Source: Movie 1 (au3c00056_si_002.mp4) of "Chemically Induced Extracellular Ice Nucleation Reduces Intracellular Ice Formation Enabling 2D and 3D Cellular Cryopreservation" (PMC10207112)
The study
The authors freeze human cell lines as suspensions, monolayers and spheroids in 10% DMSO, with (+IN) or without (−IN) a soluble ice-nucleating polysaccharide from hornbeam pollen (pollen washing water) added outside the cells, and compare what happens to the cells.

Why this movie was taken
To watch ice formation in adherent cells during cooling. A title card reads "Cryomicroscopy of A549 monolayers undergoing cryopreservation". A549 is a human lung adenocarcinoma line. The images are light microscopy and no fluorescent marker is mentioned; ice is read from light scattering, so a cell that freezes inside should look darker. In the study each condition, −IN and +IN, was filmed three times; whether this file shows one or both, and in what order, is not certain, so any labels in the frames should be used. Scale bar 100 µm. Cooling rate, temperatures and frame interval are not given in the available text.

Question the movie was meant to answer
When and where does ice appear in the field during cooling, which cells, if any, freeze internally, and does this differ between conditions if more than one is shown?

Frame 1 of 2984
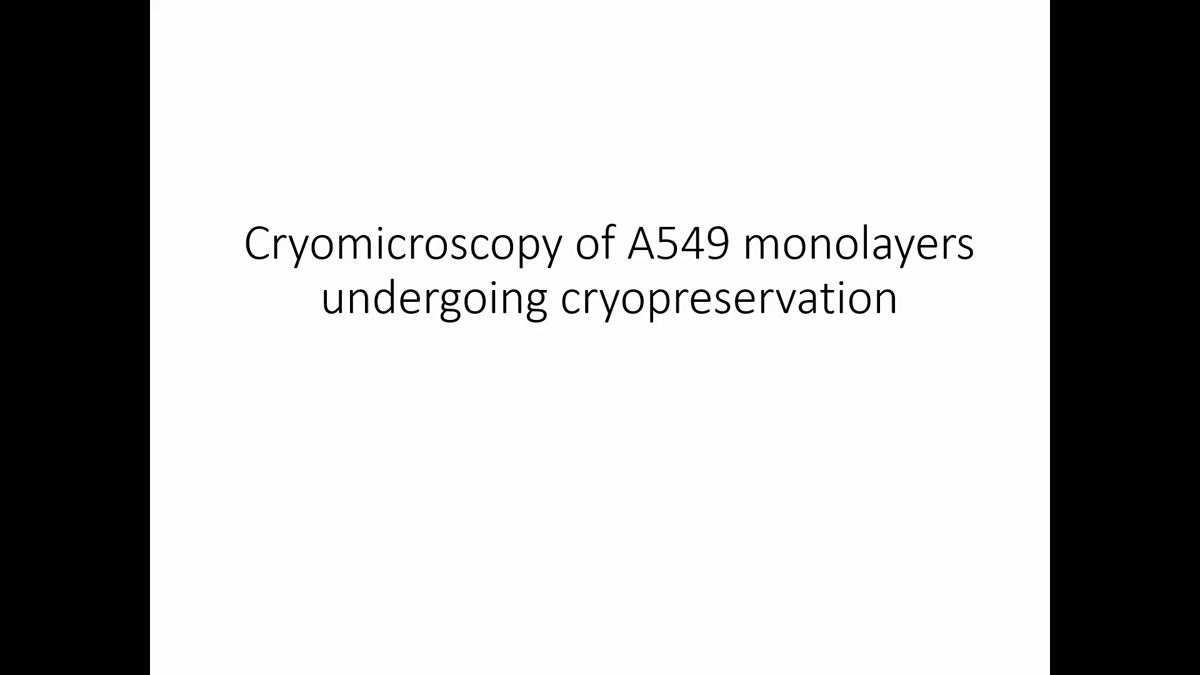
The system is a sheet of A549 lung adenocarcinoma cells, attached to a substrate and to one another and bathed in medium with 10% DMSO, a solute that enters cells and lowers the freezing point on both sides of the membrane. Small volumes of such a solution usually supercool well below their melting point, because ice needs a nucleus to start. Once ice forms outside, it excludes solutes, so the remaining liquid grows concentrated and draws water out of the cells by osmosis. If nucleation comes early, at mild supercooling, cells generally have time to dehydrate. If it comes late, ice spreads abruptly while the cells still hold supercooled water, and they are more likely to freeze inside, which is often lethal. Monolayers are thought to be especially vulnerable, since ice may pass between neighbours through cell contacts and attached cells cannot shrink freely.

The pollen polysaccharide should act as an extracellular nucleator, so the experiment probes whether the timing of outside ice decides the fate of the cytoplasm, read as darkening by scattered light.

This frame is only the title card naming A549 monolayers undergoing cryopreservation. It shows no cells or ice and no condition label, so the starting state is still unknown.

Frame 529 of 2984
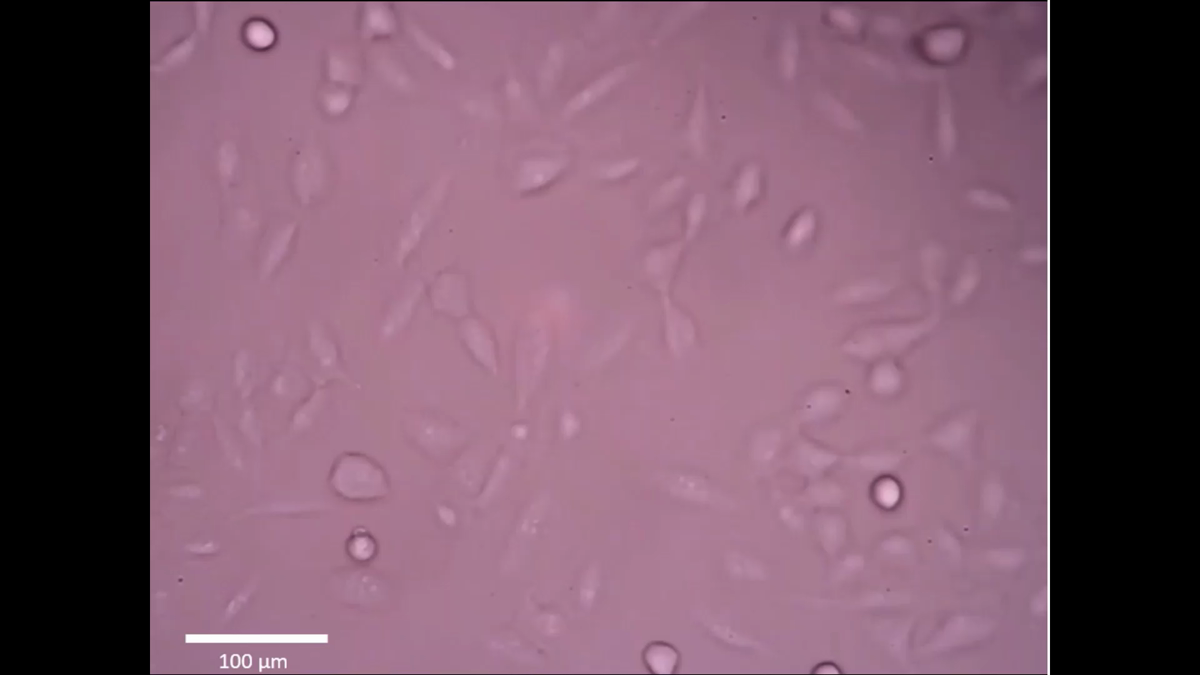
The A549 cells are still in liquid medium, without ice outside or inside: the fluid between them is clear, and no cell body has turned dark. The movie's text says this medium lacks the pollen nucleator and is cooled at 2 °C/min from 0 °C until ice forms, so this sequence is −IN. Without a temperature readout, I cannot tell whether the liquid is already supercooled; 10% DMSO melts a few degrees below 0 °C.

Most cells are spread, spindle-shaped or polygonal, so they are still anchored to the glass. A few are round with sharp dark rims, probably loosely attached, dividing or dying; those rims are refraction at a thick cell's edge, not ice. The earlier note's "sheet" needs correcting: the layer is sparse, with some cells touching in chains or clusters and many isolated. Ice passing through contacts could therefore link only some cells, making the isolated ones a useful comparison.

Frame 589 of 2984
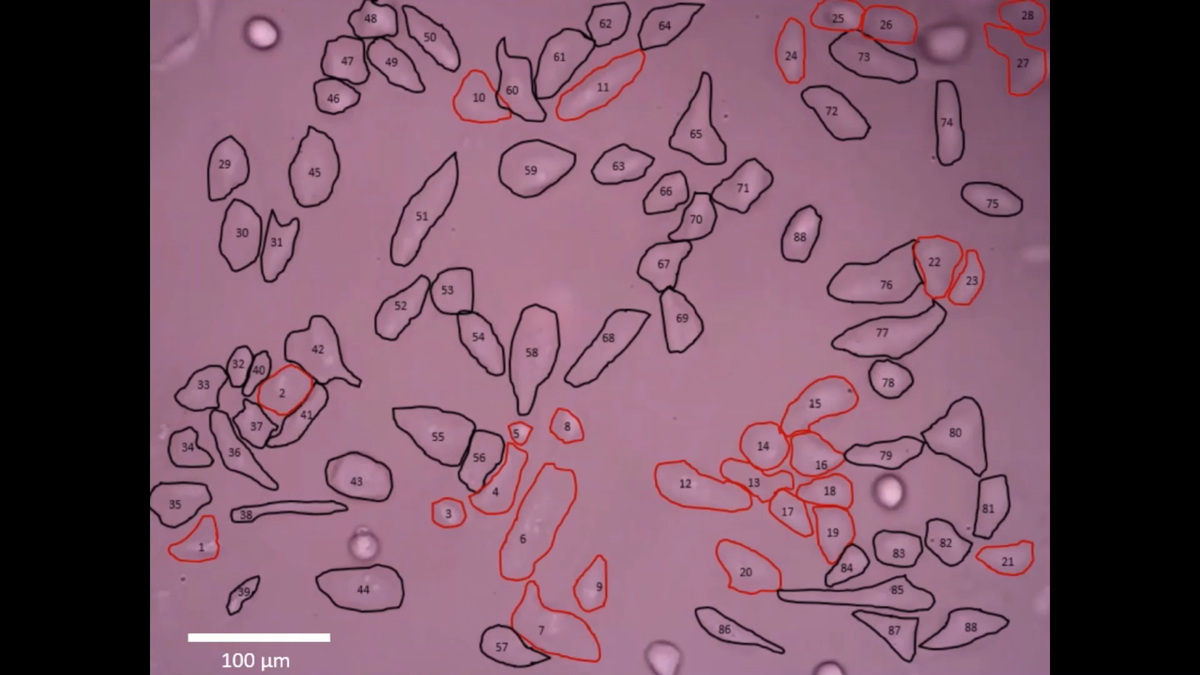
The A549 cells have not visibly responded yet. The medium is still clear and unfrozen, no cytoplasm has darkened, and the attached cells keep their positions and spread shapes, so there is no sign of ice or of marked osmotic shrinkage.

What is new is the authors' annotation, which traces the attached cells and sorts them into two classes, numbered 1–28 and 29–88. Most of the round, refractile cells are left out, which fits their being loosely attached. No key is visible. My guess is that the classes record a later outcome, such as freezing inside or not, assigned with hindsight.

If so, their arrangement bears on ice spread. Cells 13–19 form a touching cluster of one class, as contact-mediated propagation would produce. But cell 2 sits among neighbours of the other class, and cells 3, 8 and 9 stand apart, so contact alone would not explain the pattern. Only the order of darkening can test this.

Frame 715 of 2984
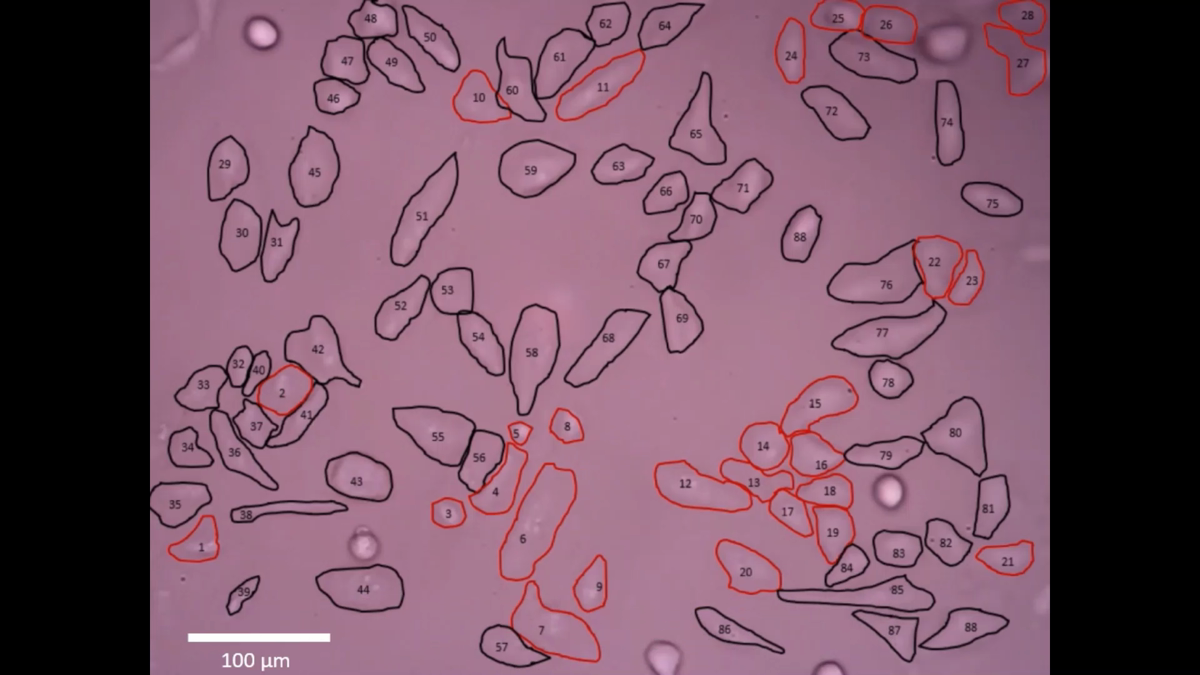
The A549 cells remain unfrozen in liquid medium, with no visible change: no ice front crosses the spaces between them, no cytoplasm darkens, and the attached cells still fill their traced outlines. That steady size is what an ice-free system should show. Until ice forms outside, nothing concentrates the medium, so the cells have little osmotic reason to lose water, however cold they get. If cooling is continuing below the melting point, supercooling would be building up inside and outside alike, with no protective dehydration. Without a temperature readout, and because the movie may be nearly paused here, I cannot confirm that.

The authors' caption says only that cell locations were overlaid, so it neither supports nor weakens my guess that the two classes record outcome. One small correction: the label 88 is used for two separate cells, so the second class has one more cell than its numbering suggests.

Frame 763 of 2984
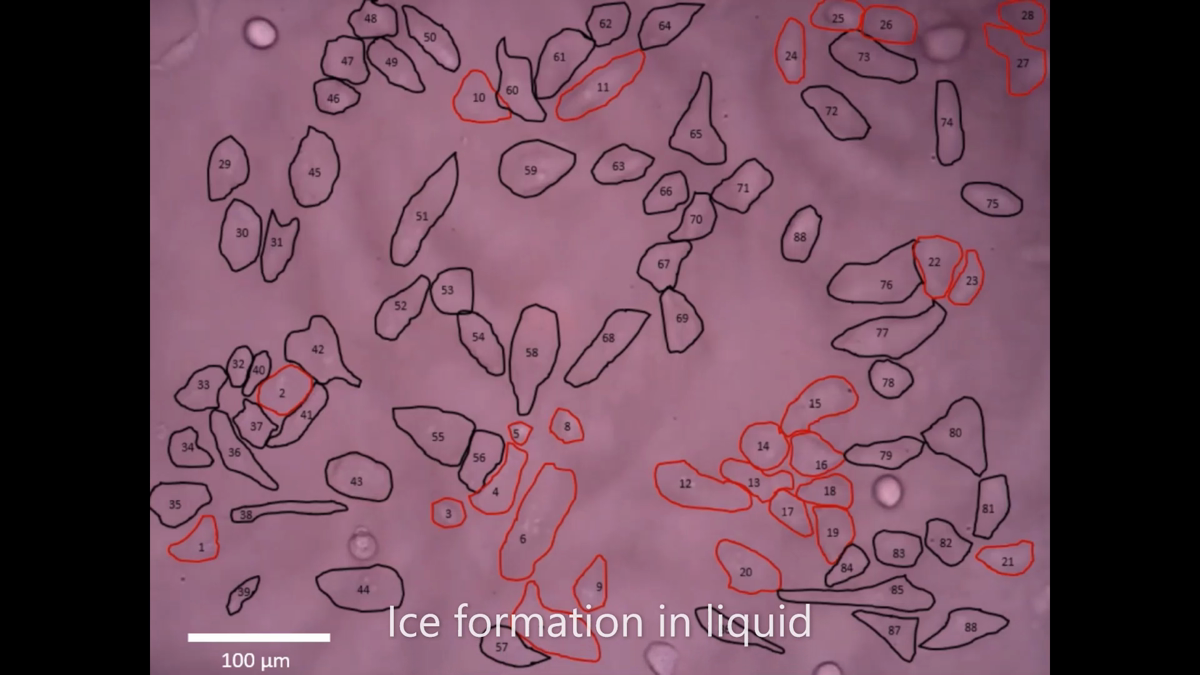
The A549 cells are still visible and unfrozen, while something, probably the first ice, has appeared above or beyond their focal plane. In a single step the even liquid becomes about 9% dimmer and crossed by soft, curved, darker streaks, which then hardly change until the movie labels the scene "Ice formation in liquid". The streaks pass over cells and gaps alike and no edge or crystal is sharp, so ice in another layer of the thin film is likely; frost or condensation in the light path could look similar.

The round, refractile cells lose some contrast but keep their bright centres and dark rims, and the attached cells remain visible within their outlines. The medium at the level of the cells has therefore not yet turned into the scattering ice that would hide them. No cytoplasm darkens in either class, even in the touching cluster 13–19. If ice has begun in the film, it should start to concentrate the remaining liquid and draw water from the cells, but no shrinkage is evident. The still texture suggests that playback is slowed or held, so little real time may have passed.

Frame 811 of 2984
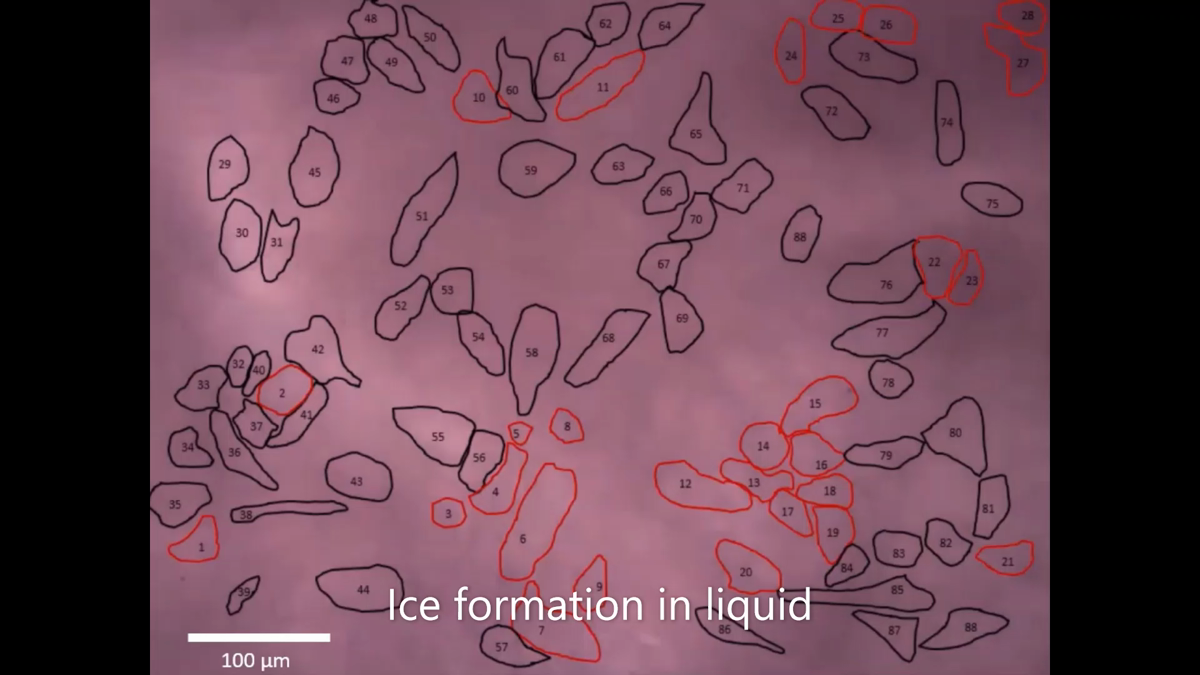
The bulk of the medium around the A549 cells now freezes. Between one view and the next the field loses more than half its light, gaps and cells alike, as expected when a supercooled liquid turns to many small, light-scattering crystals. No front is caught part-way, so the ice crossed the field faster than the camera images shown here can resolve. The earlier faint mottling was at most a prelude to this. Most of the brightness then returns in a few nearly uniform jumps across the whole field, which is how a camera resets its exposure; it need not mean that the ice cleared. Uneven cloudiness remains, and the round, refractile cells disappear from view, veiled by ice in the light path.

No traced cell darkens separately from its surroundings, in either class, so internal ice is not shown at this moment. A cell that froze together with the medium would be masked by this darkening, and the drawn outlines are fixed, so they cannot reveal dehydration. Water should now be leaving the cells, while any cytoplasm still liquid is probably supercooled.

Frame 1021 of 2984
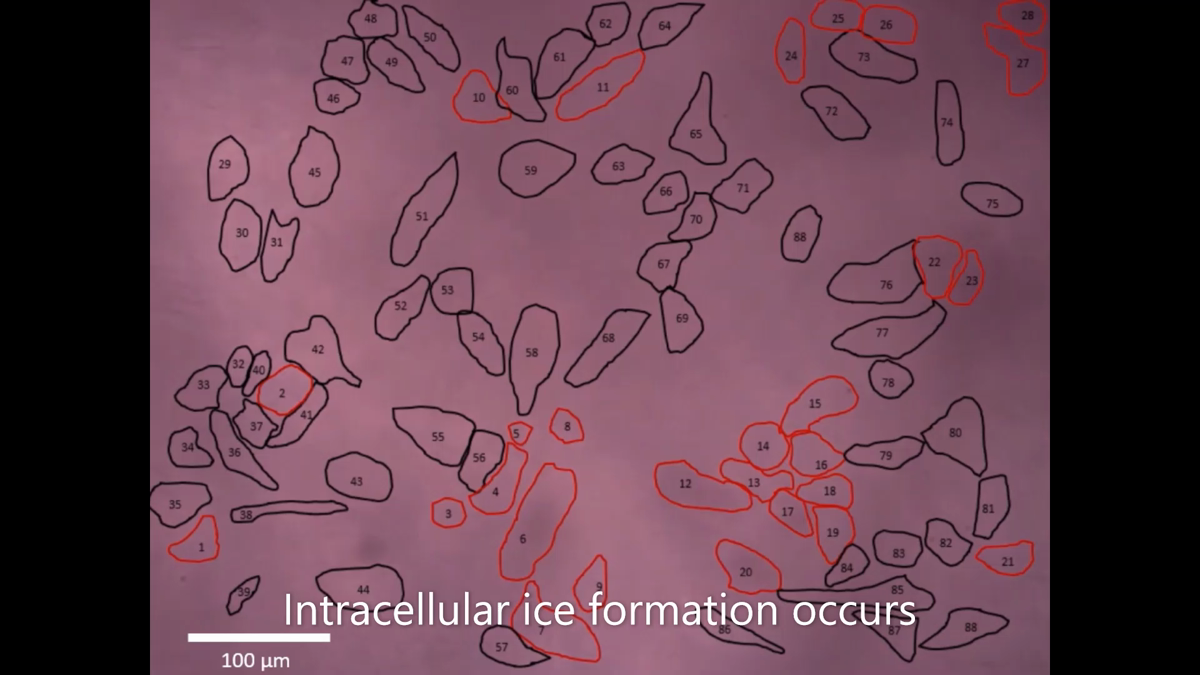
Ice now starts inside individual A549 cells, some time after the outside ice has settled. For most of this stretch the caption announces intracellular ice but no cell changes. Then, at the end, single cells darken abruptly up to their borders, probably because many small crystals scatter light within the cytoplasm. The first is an untraced cell, one of the round, loosely attached ones, beside cell 44; then come 12 and 20 together, followed by 6 and 17. Each change is complete within one or two views and only about 5–8% deep, so it is easily lost in the ice haze.

The lag behind the medium shows that in these cells the membrane kept ice out for a time, leaving supercooled water inside. What breaches it is not visible: outside ice may seed through or damage the membrane, or an internal nucleator may act.

The round cell, 20 and 6 have no darkened neighbour touching them, so ice can start in separate cells independently. Cell 17 is linked to 12 through cell 13, so passage through contacts is possible there, though 13 itself does not visibly darken. All four traced cells belong to class 1–28, which supports reading the classes as outcomes.

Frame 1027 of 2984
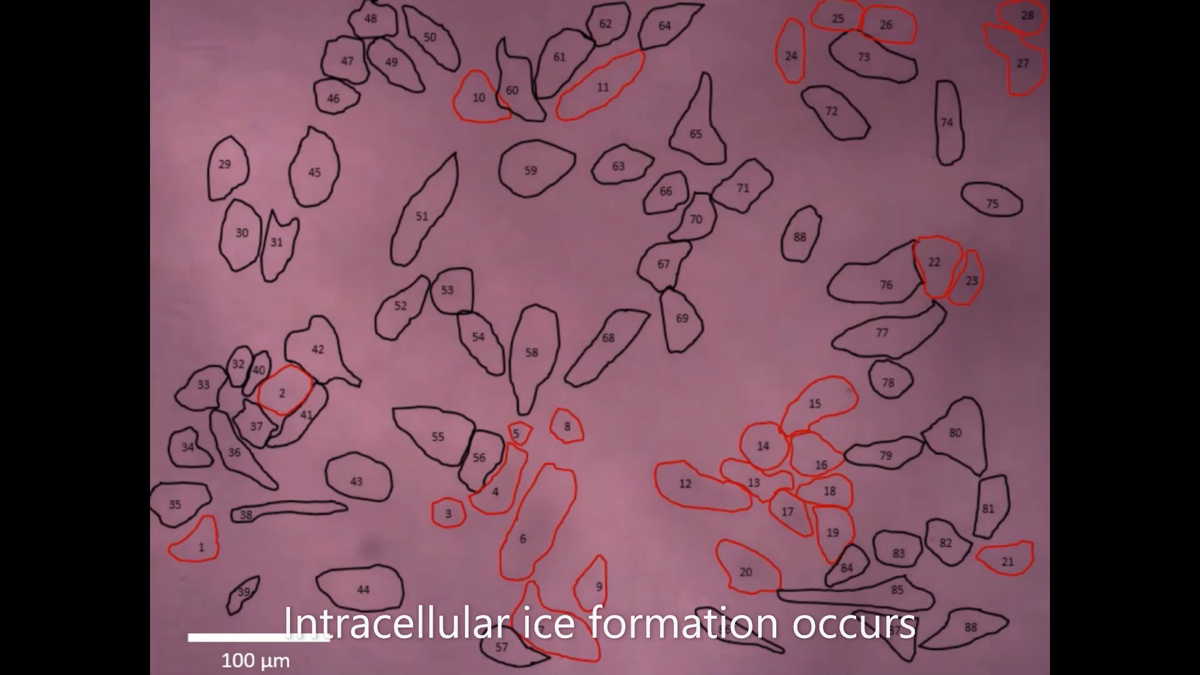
Two more A549 cells now freeze inside: 3 and 4 darken together within this very short interval. Cell 3 stands apart, with no cell touching it, so its ice probably started in place or was seeded from outside. Cell 4 lies close beside the already darkened cell 6 without clear contact, so its freezing could be independent or helped by a neighbour. Cell 7 below, and cell 56, which touches 4, have not followed.

Cells 6, 12, 17 and 20 and the untraced round cell stay darker than their surroundings, as lasting crystals inside them would make them. The whole field brightens by about 5% in one jump, frozen and unfrozen cells alike; that is a camera exposure step and does not mean any ice has cleared, though it makes the dark cells harder to pick out by eye.

Both newcomers belong to class 1–28, and no cell of the other class darkens. Most cells still show no internal ice, so the membranes are giving way one cell at a time, although all of these cells have been in contact with frozen medium for a similar period.

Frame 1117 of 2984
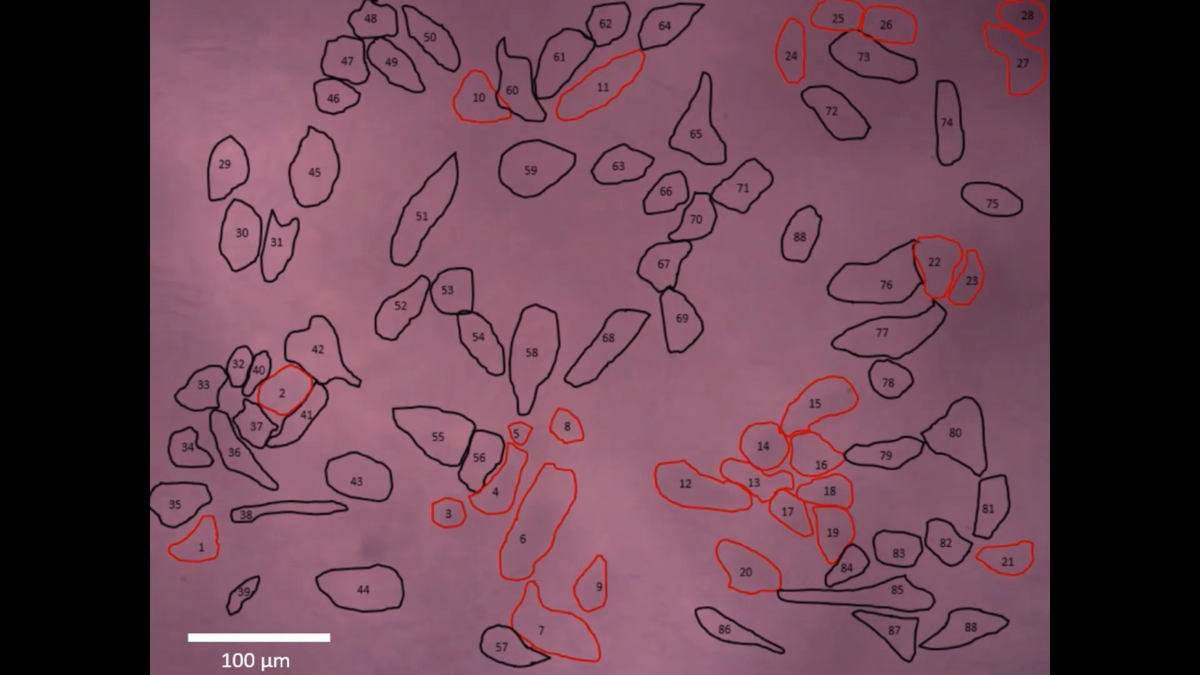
Internal freezing continues through the A549 cells, one or two at a time. Cell 28 darkens first in this interval, then 9, then 14, then 18 and 19 together, then 5 and 15. Each darkens abruptly between quiet pauses and stays darker than the haze, as crystals filling the cytoplasm would make it.

The order within the touching cluster is suggestive. Cells 12 and 17 had already frozen; now 18, which touches 17, darkens with its neighbour 19, and 15 follows after 14, which it touches. That is what ice passing through cell contacts would produce. Yet 28 and 9 touch no cell seen to freeze, so new ice also starts independently, and a shared local difference in the outside ice could make neighbours freeze at similar times. Contact is not sufficient either: 84, which touches 19, does not darken.

The speck in cell 15 was there in the liquid medium, so it is an inclusion or debris, not a seed of ice. All the cells that freeze belong to class 1–28. The unfrozen ones are probably still losing water to the concentrated medium, which makes their cytoplasm harder to freeze, but that dehydration is not visible.

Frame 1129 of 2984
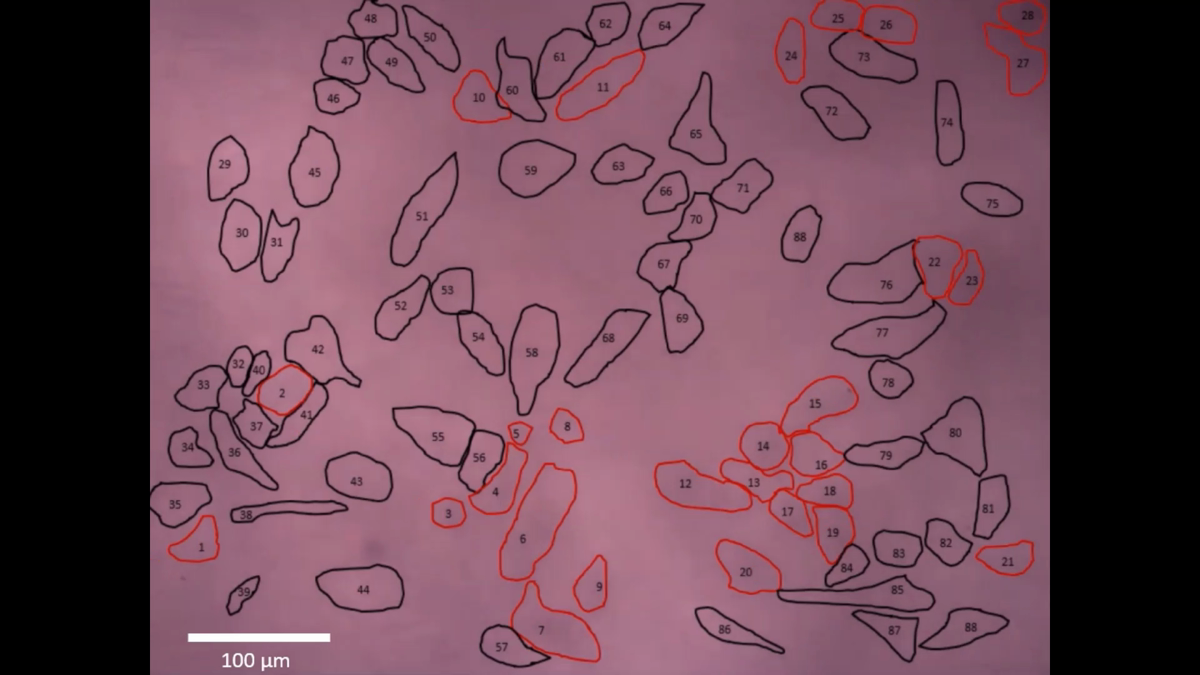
Two more A549 cells freeze inside. Cell 7 darkens abruptly, and cell 25, at the edge of the field, darkens at about the same time. Cell 7 touches cell 9, which froze earlier, so its ice could have come through that contact, after a pause. Cell 25 touches 26 and 73, neither of which has darkened, so it more likely froze on its own or from a cell outside the view. Both belong to class 1–28.

Immediately afterwards the whole field brightens by about 7–8% in one jump, across cell borders and in both classes. The evenness and suddenness point to a camera exposure step, so it says nothing about crystals merging or thawing. Before this jump the field had been dimming slowly, so the outside ice was probably still thickening between the cells.

The other traced cells hold steady. Internal freezing is therefore still scattered in time, with single cells giving way long after the medium froze, which fits separate, chance nucleation or seeding events more than one wave crossing the whole field.

